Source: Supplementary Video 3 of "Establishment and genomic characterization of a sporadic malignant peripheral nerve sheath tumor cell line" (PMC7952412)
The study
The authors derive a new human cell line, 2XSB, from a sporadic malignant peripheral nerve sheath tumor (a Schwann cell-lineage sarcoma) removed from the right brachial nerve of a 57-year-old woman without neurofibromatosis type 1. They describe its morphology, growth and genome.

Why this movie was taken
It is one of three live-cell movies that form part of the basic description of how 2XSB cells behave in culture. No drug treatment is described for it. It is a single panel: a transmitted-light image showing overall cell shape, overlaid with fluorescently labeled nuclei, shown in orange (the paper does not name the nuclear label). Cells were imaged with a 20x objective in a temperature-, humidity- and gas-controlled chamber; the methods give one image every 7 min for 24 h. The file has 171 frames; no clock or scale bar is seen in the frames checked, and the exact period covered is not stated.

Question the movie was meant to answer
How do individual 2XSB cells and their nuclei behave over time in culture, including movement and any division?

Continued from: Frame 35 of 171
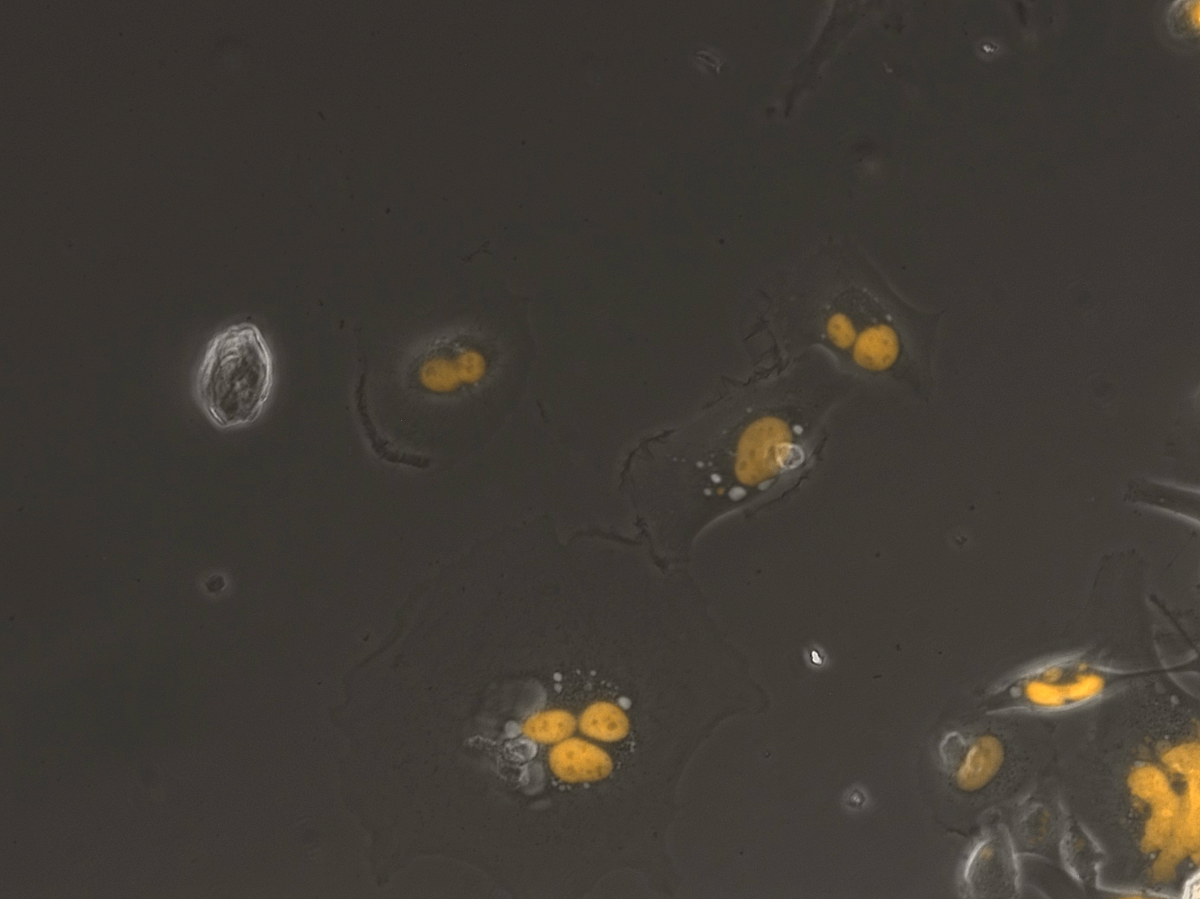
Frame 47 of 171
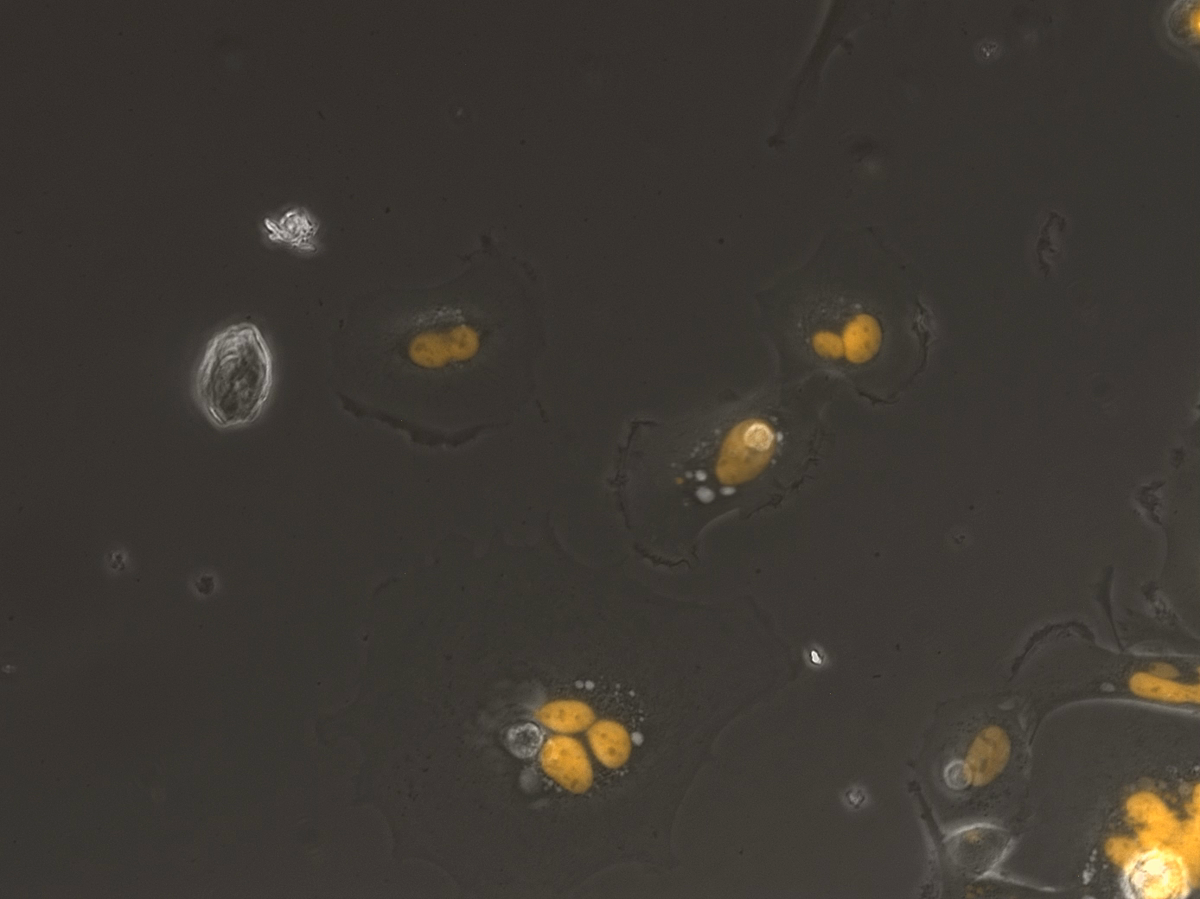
The newcomer reverses out of the gap and flattens. Its bright edges fade as its rod-shaped nucleus moves back toward the edge of view, and by frames 45 to 47 its rear process gives way to a ruffled fan facing the oval-nucleated cell. New actin protrusion has probably replaced tension as the dominant force, so its motion is exploratory.

The small, faintly labeled bodies round and spread independently. One is a smooth, ringed sphere from frame 36 to 43 and flattens at frame 44, while another beside it elongates, rounds and flattens between frames 36 and 41. Such cycles need a working cortex and adhesion, so these are living cells with little DNA or motile fragments. A ringed round cell enters over the giant cell's nucleus. It matches in size the round neighbor that left nearby, so it is probably the same cell, and overlap explains its bright signal.

The isolated cell's ruffle makes nearly two clockwise circuits, sometimes with two fronts, so the wave persists at roughly 40 to 45 minutes per turn if frames are 7 min apart. The largest cell's three nuclei turn clockwise as a group by about 30 degrees, probably carried by cytoskeletal forces. Nothing divides.

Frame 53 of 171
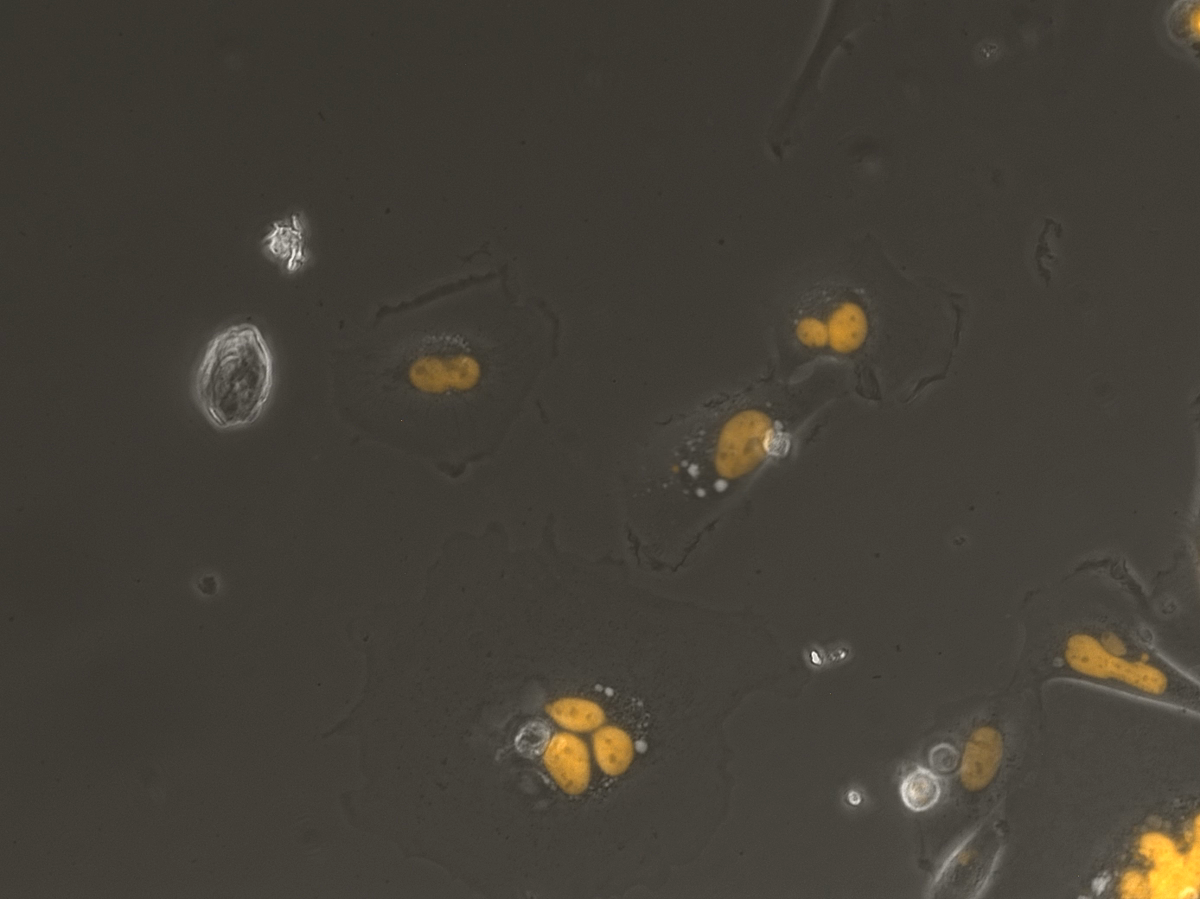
The newcomer has switched back to inward movement. Its elongated nucleus shifts steadily into the gap from about frame 49, behind a ruffling lamella and along a straight, bright-edged border, so protrusion ahead and tension along that edge probably act together. More of the nucleus now shows: a dumbbell-shaped main body with a smaller, dimmer body and a speck alongside, possibly micronuclei, though deep lobing could look similar.

Two faintly labeled spindles lie side by side from frame 49. At frame 52 one of them rounds into a bright sphere beside the oval-nucleated cell while the other stays stretched, so each small body still attaches and contracts independently. The ringed cell over the giant cell's nucleus slips back past the edge of view around frame 51, which shows that it was loosely overlying, not engulfed.

The central cell narrows toward its upper neighbor, with one edge pulled taut, suggesting tension across their contact. Its refractile body slips off the nucleus again. The isolated cell's ruffle keeps circulating while its nucleus drifts slightly downward. No cell divides.

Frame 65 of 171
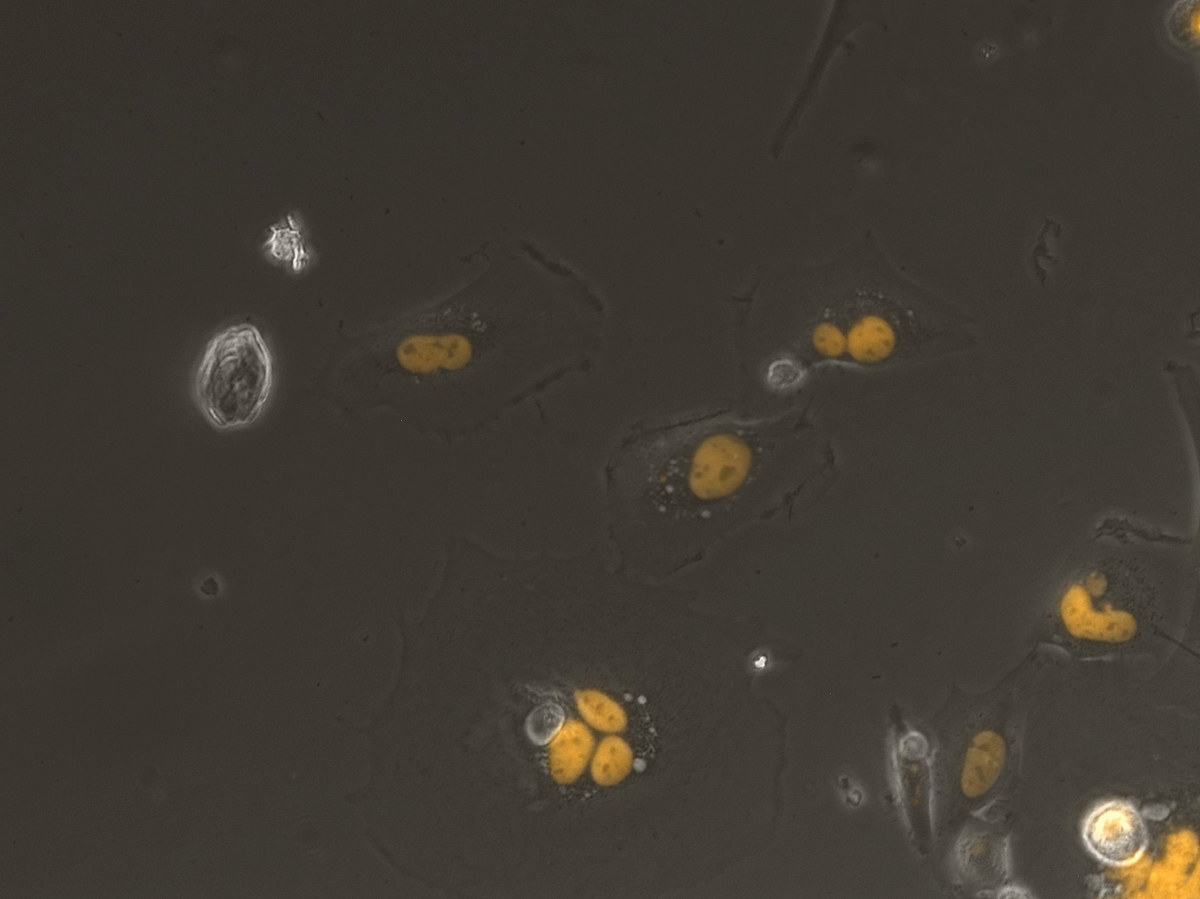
The central cell partly releases its tension on its upper neighbor. Through frame 63 it narrows toward their contact, its nucleus elongated along the same line; by frame 65 it has recoiled and spread, ruffles line the freed side, and the nucleus is rounder. Partial release of tension would explain this. The bright body leaves its nucleus and travels along the taut border to the neighbor's edge, so it is more likely a surface-bound particle or fragment than a vacuole.

In the newcomer, the taut border relaxes and the nucleus folds from a rod into a crescent around its small satellite body, probably as axial tension drops. Interphase shape change fits better than division.

The bright sphere beside the oval-nucleated cell elongates, then spreads into a thin spindle, while the body below rounds up and spreads again. Both are faintly labeled and adhesive, so they are probably small cells or motile fragments. A phase-bright round cell, matching the one that recently lay over the giant cell's nucleus, re-enters beside it. Its label is moderate and shows no chromosome plate; arrest, detachment and death remain more likely than ordinary mitosis. The largest cell's nuclei turn a further 30 degrees clockwise.

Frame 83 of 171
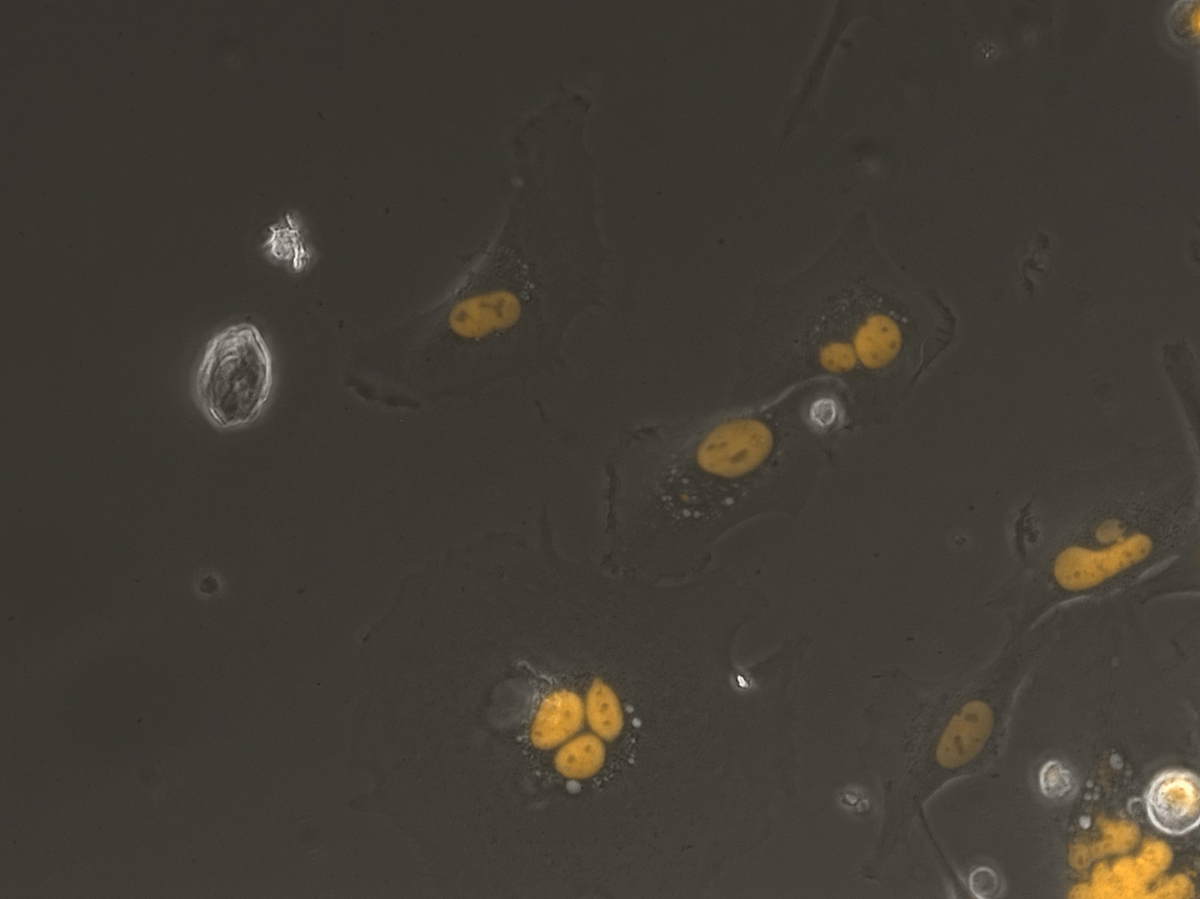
The isolated cell is starting to polarize. After about frame 71 it stretches a long lamella from its upper side, with a concave edge behind it and a second ruffle at the opposite end, while its nucleus shifts by most of its own length toward the new lamella. The nucleus now reads as one bilobed body with a shallow waist, not a separated pair. Its circulating actin wave has probably given way to longer-lived protrusions, though two competing ends limit net travel.

A taut line still joins the central cell to its upper neighbor, so contact persists or has re-formed. The bright body rounds up beyond that line by frame 83.

The newcomer's nucleus straightens from crescent to rod along a taut border it now shares with the oval-nucleated cell, consistent with renewed tension. Its satellite body stays separate.

The phase-bright round cell remains round for all 18 frames without dividing, roughly 2 h at 7 min per frame. Dividing cells in the study's other movies stayed round for only about 4 to 10 frames, so arrest, detachment or death is likelier. The largest cell's three nuclei turn another 40 degrees clockwise together.

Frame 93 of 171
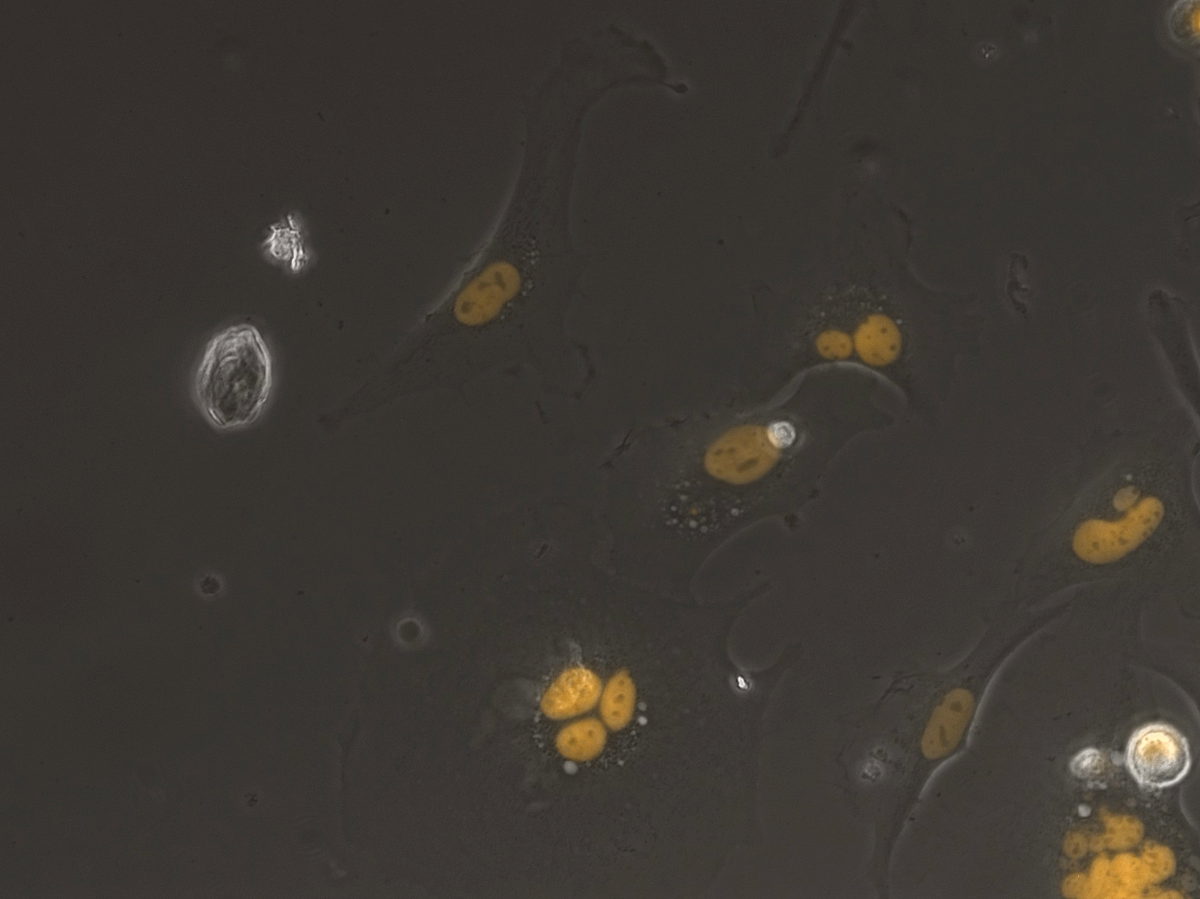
The isolated cell now commits to one long axis. Its upper lamella opens into a hooked, ruffled fan by frame 90, while the opposite end loses its broad ruffle and tapers into a tail by frame 93. Its bilobed nucleus tilts onto the same line and edges toward the fan. Protrusion probably dominates above while contraction draws in the tail, although a ruffling side lobe still competes.

The central cell meanwhile advances a broad, rounded margin against or beneath its upper neighbor, so the link between them is better read as a lamella than as a thin bridge. The bright body travels back to the nucleus by frame 88 and stays there, as retrograde actin flow could do to a surface-bound particle.

The oval-nucleated cell narrows into a spindle along a bright, concave edge, suggesting renewed tension, whereas the newcomer's nucleus bends again around its satellite.

The phase-bright round cell shifts inward but remains undivided more than 30 frames after re-entering, further weakening ordinary mitosis. The largest cell's nuclei keep turning clockwise.

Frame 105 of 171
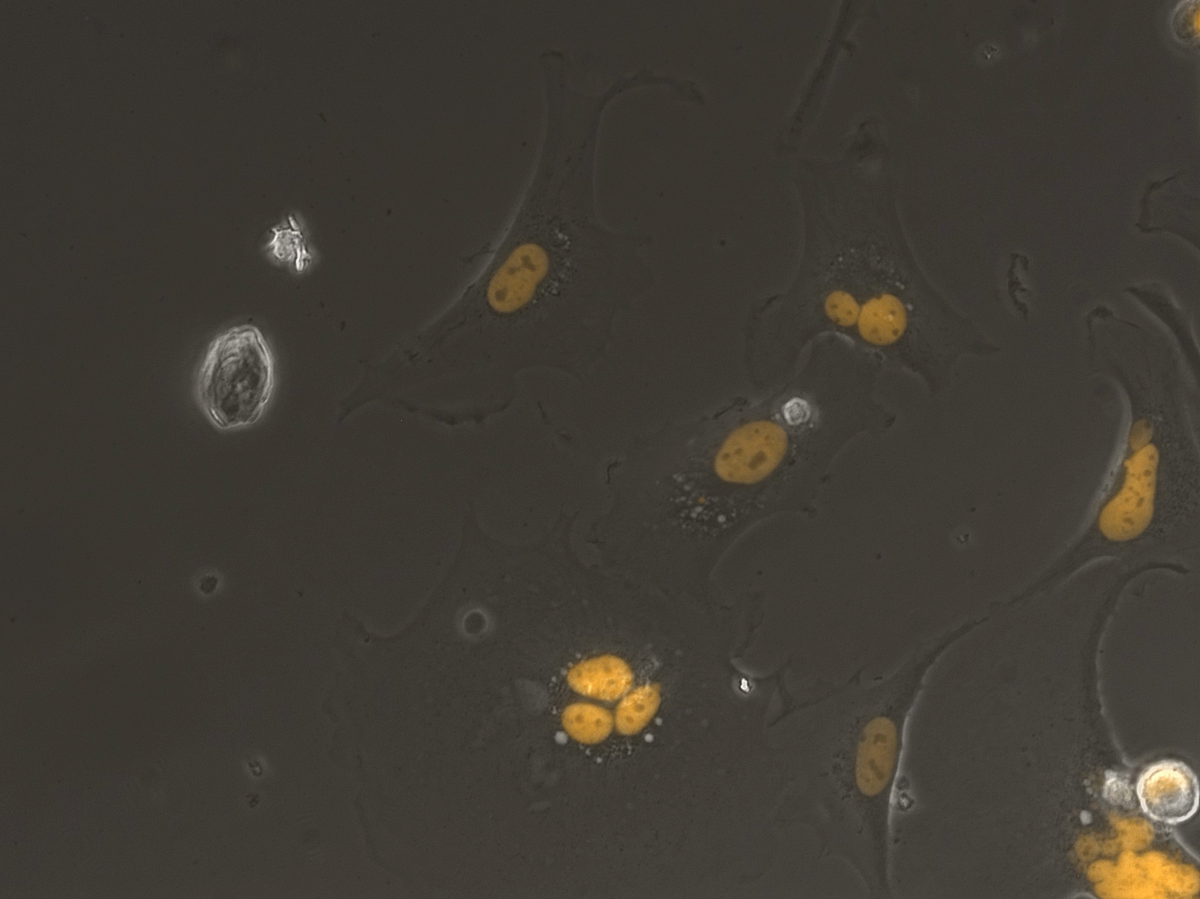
The oval-nucleated cell is migrating away from the newcomer and giant cell, toward the largest cell, and its nucleus advances steadily. The border it shared with the newcomer thins into a long strand, probably an adhesive tether or retraction fiber. A small round body stays nearly still as the cell passes, ending up on its rear edge. The newcomer's nucleus straightens beside a taut, concave margin, and its satellite swings to the tip, consistent with renewed tension.

The isolated cell keeps its long axis, and its nucleus still edges forward, but its upper fan thins to a two-pronged fork. Meanwhile a ruffle travels clockwise from its side lobe to its lower edge, so the lateral wave has probably resumed along one flank and competes with the front.

In the largest cell, the margin draws into concave arcs, and a particle on its lamella moves steadily toward the nuclei while one outside stays put. Retrograde actin flow or edge retraction could carry it. The nuclei turn clockwise by about 35 degrees more.

The phase-bright round cell is still undivided.

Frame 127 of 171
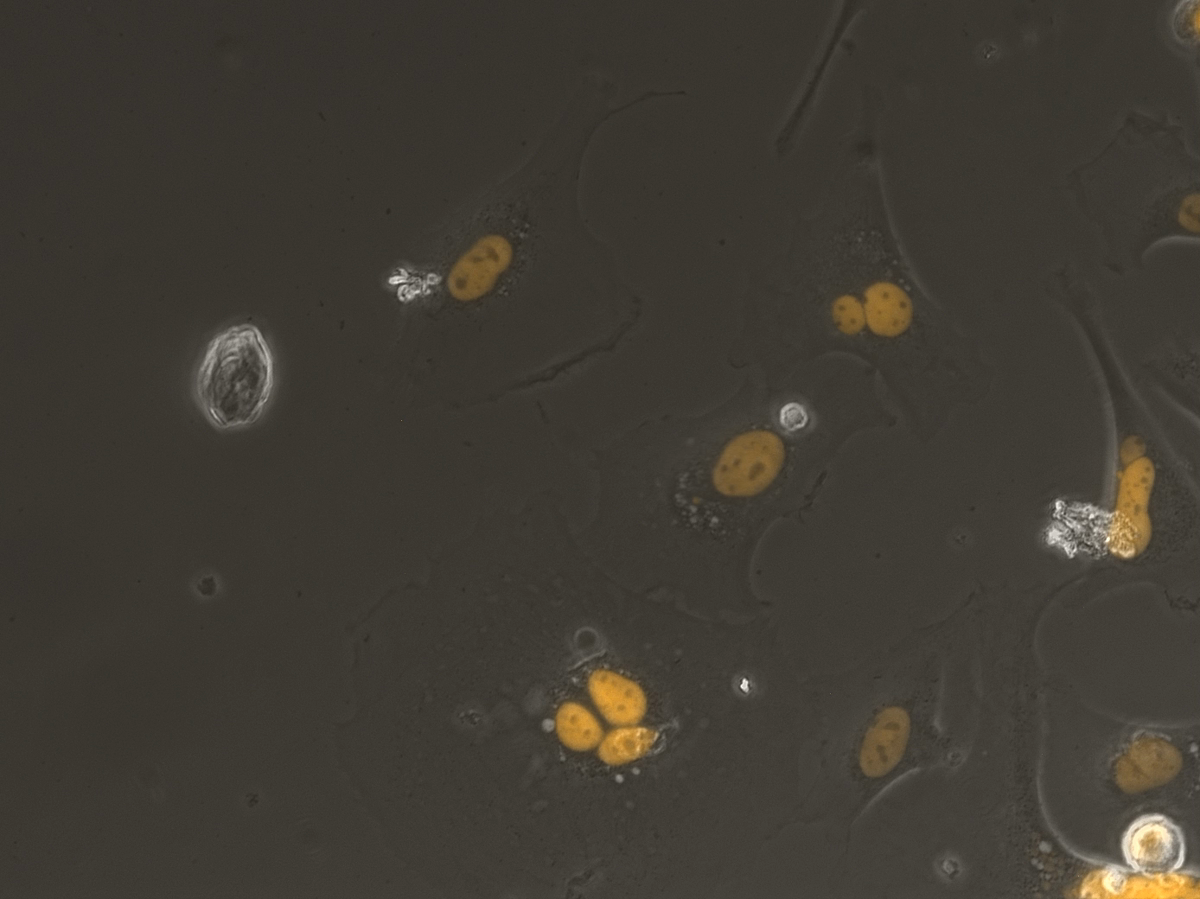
The oval-nucleated cell loses its tether to the newcomer and turns back. Its strand fades by frame 112, its bright concave edge gives way to a broad lamella by frame 120, and its nucleus, after drifting toward the largest cell, moves back toward the giant cell. Releasing the tether probably let protrusion restart on that side, so its migration was not persistent.

Retrograde actin flow now looks the better explanation for particle transport. In the largest cell, the particle keeps approaching the nuclei although the concave margin has respread outward, which argues against edge retraction as the carrier. The isolated cell spreads a new side lamella toward a stationary refractile clump, and only after that lamella arrives, from about frame 118, is the clump drawn in to the nucleus. The clump over the newcomer's nucleus appears abruptly between frames 123 and 127; the nucleus keeps its shape, so settling debris is likelier than death.

The giant cell slides toward the edge of view as a cell with a dim, lobed nucleus spreads in beside it. The phase-bright cell stays round, the largest cell's nuclei keep turning clockwise, and nothing divides.

